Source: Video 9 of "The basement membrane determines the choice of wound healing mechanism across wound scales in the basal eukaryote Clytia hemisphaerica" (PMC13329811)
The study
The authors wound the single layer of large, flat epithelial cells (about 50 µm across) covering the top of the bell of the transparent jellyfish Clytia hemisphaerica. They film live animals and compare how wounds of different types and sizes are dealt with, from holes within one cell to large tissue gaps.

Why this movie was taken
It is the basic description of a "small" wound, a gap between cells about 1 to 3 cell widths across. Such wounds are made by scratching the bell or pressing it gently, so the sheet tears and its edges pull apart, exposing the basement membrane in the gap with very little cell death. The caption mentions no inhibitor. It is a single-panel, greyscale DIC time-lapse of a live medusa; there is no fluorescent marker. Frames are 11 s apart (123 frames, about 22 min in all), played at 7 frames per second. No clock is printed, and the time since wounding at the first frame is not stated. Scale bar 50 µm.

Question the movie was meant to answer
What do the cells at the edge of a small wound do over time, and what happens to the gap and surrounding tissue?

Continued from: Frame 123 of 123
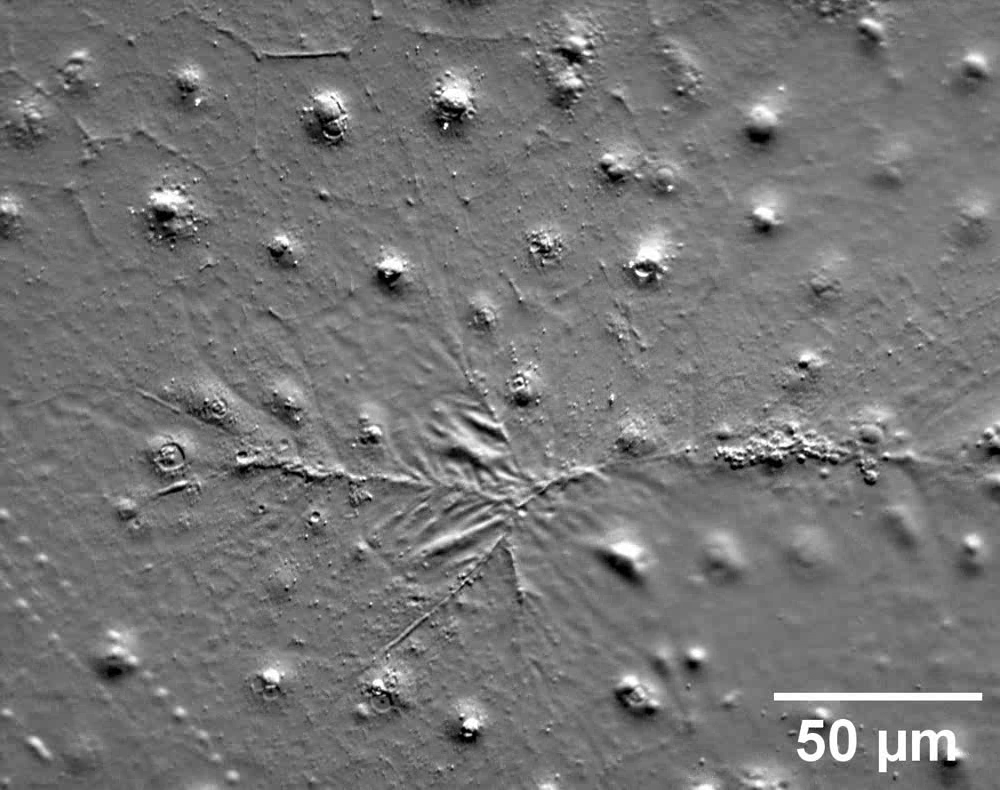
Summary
The *Clytia* bell epithelium repairs a tear by sending thin lamellipodia over the exposed matrix while the sheet behind follows. At first the gap was about 170 µm long, with lamellipodia already along much of its margin. By 4.6 min both margins had advanced by roughly 10 µm over the matrix, with nuclei several rows deep following; the upper sheet seemed to lead only because the matrix itself slid about 5 µm toward the lower one. From about 6 to 7 min opposing veils met and the ends zipped inward, leaving about 65 µm of bare matrix. By 10 min the margin was gathering into folds. Throughout, cells slid in from both ends, bringing the ends together at about 3–5 µm per minute for most of closure. The last veil edges met at about 13–14 min, the covered patch crumpled by 15 min, and the gathering stopped. By 18 min a single narrow seam remained. Nuclei at its two ends then moved apart by about 5 µm without reopening it. Part of the wider drift may be bell movement, as in the last frame. At 22 min the seam was still folded, with no visible mature junction.

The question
The movie answers this clearly for cell behaviour and partly for mechanism. Edge cells crawl (frames 1–26), meet and zip from the ends (32–38), then gather the margin while their veils cover the remaining matrix (55–84). The gap closes within about 15 min of filming. Surrounding tissue is drawn in through intact contacts: nuclei flanking the two ends approach by roughly 55 µm by frame 98, then separate slightly. No clear cell loss accompanies closure. The sequence of crawling, zippering, contraction along the seam and relaxation matches earlier work in *Clytia*, where the contraction needs myosin II (PMC5735930). In the study's companion movie with low latrunculin A, where lamellipodia are inhibited, gaps narrow somewhat but several remain open after about 20 min, so crawling is probably needed. Unlabelled DIC cannot prove the cable here, separate its force from lamellipodial traction, or show when junctions reform.

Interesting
1. The cell with the largest lamellipodium, on the lower margin, advanced its edge only about 4–6 µm over the matrix by frame 26, while the margin beneath the fan moved up by about 9–10 µm, so the cell body caught up with its own fan. Protrusion size may not set speed; tension or adhesion behind the edge may. Confidence is moderate, because the matrix also moved. Traction imaging, or laser cuts behind such a fan, could test it.

2. The ends approached steadily well before most veils met, and the approach stopped within about a minute or two of the last edges meeting (frames 1–84). Margin tension may therefore act during crawling as well as after zippering, and loss of a free edge may end it. I am moderately confident of the timing, less of the cause. Live myosin and cadherin labels, and cuts in the ridge between puckers, would test it.

3. After closure, the ends of the seam move apart while its folds soften (frames 98–120), first quickly, then more slowly. Gathered cells are probably re-expanding as contraction falls. Confidence is moderate for movement along the seam and low for the retreat of upper nuclei, where bell movement contributes. Tracking against fixed matrix marks, with myosin inhibition added after closure, would separate these.

